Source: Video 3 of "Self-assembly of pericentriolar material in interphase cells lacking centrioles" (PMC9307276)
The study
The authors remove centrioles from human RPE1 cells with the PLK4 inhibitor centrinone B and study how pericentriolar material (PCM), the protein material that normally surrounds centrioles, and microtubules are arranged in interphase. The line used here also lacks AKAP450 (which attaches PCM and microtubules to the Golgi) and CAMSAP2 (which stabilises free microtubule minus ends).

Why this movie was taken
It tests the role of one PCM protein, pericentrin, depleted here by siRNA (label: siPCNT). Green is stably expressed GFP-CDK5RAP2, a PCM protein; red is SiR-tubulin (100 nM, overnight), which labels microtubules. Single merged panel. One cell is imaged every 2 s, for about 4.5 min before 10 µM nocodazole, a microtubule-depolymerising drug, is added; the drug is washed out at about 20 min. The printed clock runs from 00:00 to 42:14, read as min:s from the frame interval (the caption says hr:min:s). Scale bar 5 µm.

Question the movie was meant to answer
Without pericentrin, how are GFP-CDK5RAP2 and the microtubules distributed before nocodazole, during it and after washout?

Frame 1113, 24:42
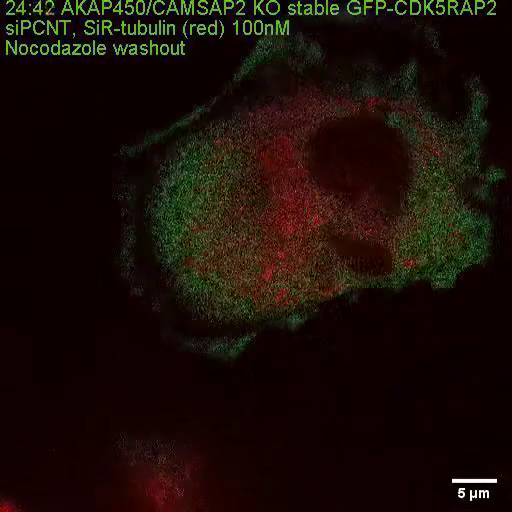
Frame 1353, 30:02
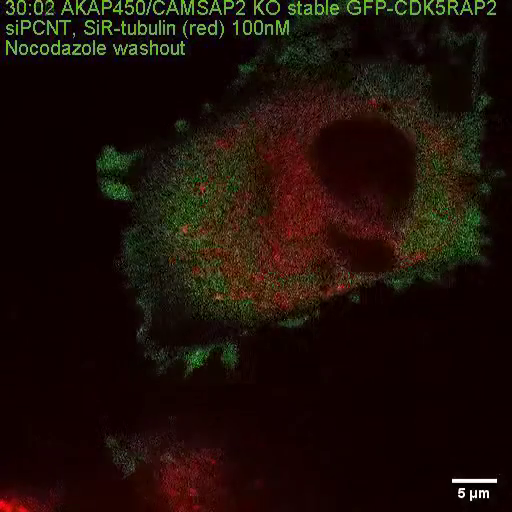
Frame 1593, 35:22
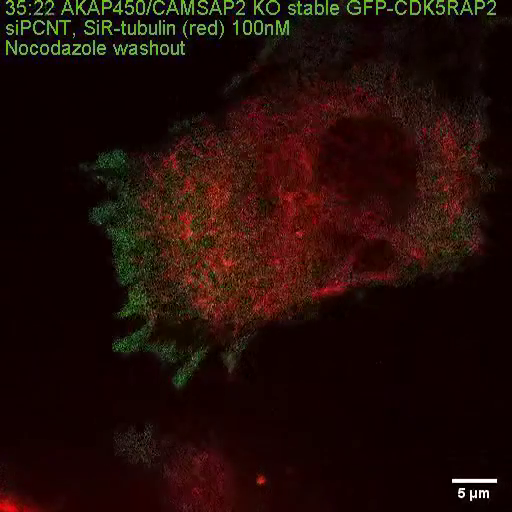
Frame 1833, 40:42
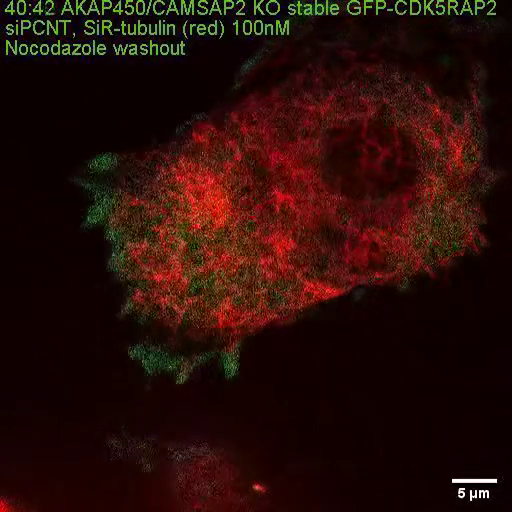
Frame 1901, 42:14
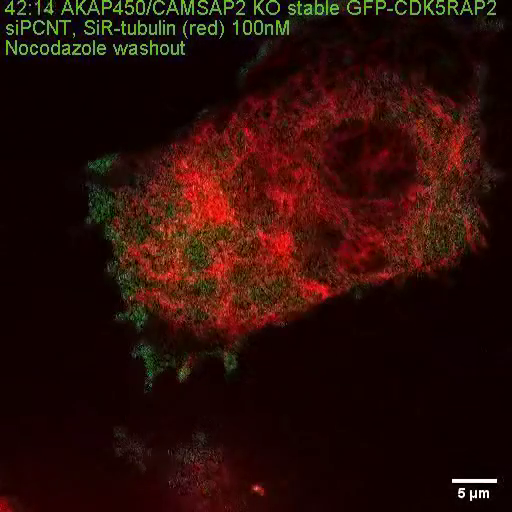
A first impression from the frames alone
Microtubules return first in the two CDK5RAP2-richer zones, not in the tubulin-rich perinuclear strip. Frames: after washout, SiR-tubulin haze is strongest in a strip beside the nucleus where GFP-CDK5RAP2 is low, while GFP is higher in the broad lobe and beyond the nucleus (frames 925 to 1303). When filaments appear (about 1521 to 1629), they multiply first in those two GFP-richer zones, and the strip stays comparatively hazy. Established: CDK5RAP2 binds gamma-tubulin complexes through its CM1 region and can promote nucleation. Inference: without pericentrin, dispersed CDK5RAP2 may act as a distributed nucleator, so lack of a cluster would not mean lack of activity. Alternatively, filaments are simply easier to resolve in thin cytoplasm, or organelles in the strip exclude polymer. GFP also dims with a focal change near frame 1358, which limits direct comparison.

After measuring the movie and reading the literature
Microtubules regrow broadly, fastest in the cell's lobe
In one pericentrin-depleted cell, microtubules came back earliest in the broad lobe after drug washout, but the second zone rich in the scaffold protein CDK5RAP2 did not come back ahead of the poor zone, and the loose link with CDK5RAP2 cannot be told apart from a link with the amount of cytoplasm in view.

What is missing comes first. Testing whether CDK5RAP2 places new microtubules needs a cytosolic volume marker, comet origins in z-stacks, and loss of CDK5RAP2 or of its CM1 activity in living cells. None exists in these movies, so the cause stays untested.

This pericentrin-depleted cell regrows its microtubules after nocodazole washout. The first reader saw them return first in two zones rich in GFP-CDK5RAP2, the broad lobe and the cytoplasm beyond the nucleus, and later in a hazy strip beside the nucleus.

Half of that holds, in one of one cell. GFP is indeed higher in both zones (about 39 and 26 against 15 after a focus step at frames 1361-1365). Red and green noise are nearly identical in single frames of this compressed video, so I measured filaments from time averages, split into independent halves, in red minus green. The lobe leads the strip by about 32-64 frames, roughly a minute, in all 200 random placements of the zones. The far zone precedes the strip in only 0.5% of placements; it starts with it or just after, then overtakes it. On mean red alone, far is slightly ahead of strip early on. The first rods are scattered through all zones.

The CDK5RAP2 reading predicts that more protein gives more regrowth beyond what cytoplasm gives. Red gain follows GFP loosely across the cell (0.42-0.48; 0.24-0.28 once position is controlled; p about 0.04 against spatial shifts) and not within the far side. Gain per unit GFP is highest in the GFP-poor strip (1.12 against 0.89 and 0.83), though haze could raise it, and GFP-bright protrusions gain almost nothing. Video 7, a second pericentrin-depleted cell which still has CAMSAP2, does not decide: its correlation was -0.21 to 0.11 with one baseline and 0.05 to 0.34 with a better one. I had first counted it as negative; that was too strong.

I favour scattered regrowth through accessible cytosol, with diffuse GFP largely marking the same cytosol, at about 60%. Two results also count against this: gain per GFP varies twofold between zones, and the protrusions stay empty. Haze, and faster exchange in the left periphery, which also lost polymer first, may contribute.

The paper shows this very cell with diffuse GFP and 'random nucleation', fixed siPCNT cells with scattered regrowth and disorganised steady-state arrays. A diffuse CDK5RAP2 isoform that induces cytoplasmic nucleation is known (PMC9508486). What remains new is a one-minute lead of the lobe in a single cell, which is a small result.

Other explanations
1. Local diffuse CDK5RAP2 sets where regrowth is fastest: about 15%. For: lobe richest in GFP and first; partial correlation 0.24-0.28; Video 7 weakly positive with the better baseline (up to 0.34); siCDK5RAP2 lowers 30 s regrowth (Figure 5C). Against: far zone not before strip, strip highest per GFP, protrusions, no relation within the far side (-0.03). A general role of CDK5RAP2 in nucleation is compatible with everything seen.
2. Visibility and haze as the main cause: about 15%, and a likely contributor. For: focus step, bright strip haze. Against: mean red, which needs no resolved filaments, rises twice as much in the lobe as in the strip.
3. Local drug clearance or faster plus-end exchange in the lobe: about 10%. For: the left periphery also lost red first on drug addition (98 to 30 by frame 445; perinuclear 184 to 100; fixed boxes, moving cell). Not separable from the others.
4. Regrowth from surviving stubs: unlikely; the last polymer was perinuclear, which predicts the strip first.
5. Codec crosstalk making the pattern: rejected.

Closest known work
Nearest: PMC9307276 (source, opened): same cell; diffuse CDK5RAP2 and random nucleation reported; it gives no zone timing. PMC9508486 (opened passages): a truncated mouse CDK5RAP2 isoform, diffuse, binds γ-tubulin and MOZART2 and increases short cytoplasmic microtubules after washout; same idea of a diffuse nucleator, but overexpressed and without a spatial map. Abstracts only: PMC8164090 (Cnn autoinhibition prevents ectopic nucleation, so diffuse protein need not be active), PMC9859039 (γTuNA activates γTuRC), PMC10940162 (CDK5RAP2 stimulates γ-TuRC nucleation in vitro). Left as new: only that in this one cell the lobe leads by about a minute.

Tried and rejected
My first Video 7 result (no positive relation) did not hold: a post-washout baseline and removal of vacuoles gave 0.05 to 0.34, so I no longer use Video 7 against CDK5RAP2. Main-movie correlations limited to a Video 7-like GFP range are 0.12-0.32, so the two cells do not clearly differ. Single-frame red texture: rejected, shared codec noise. DoG SD over mean: dominated by noise and the focus step. GFP texture against filaments: 0.18-0.48 before and 0.27-0.45 during regrowth, no clear rise.

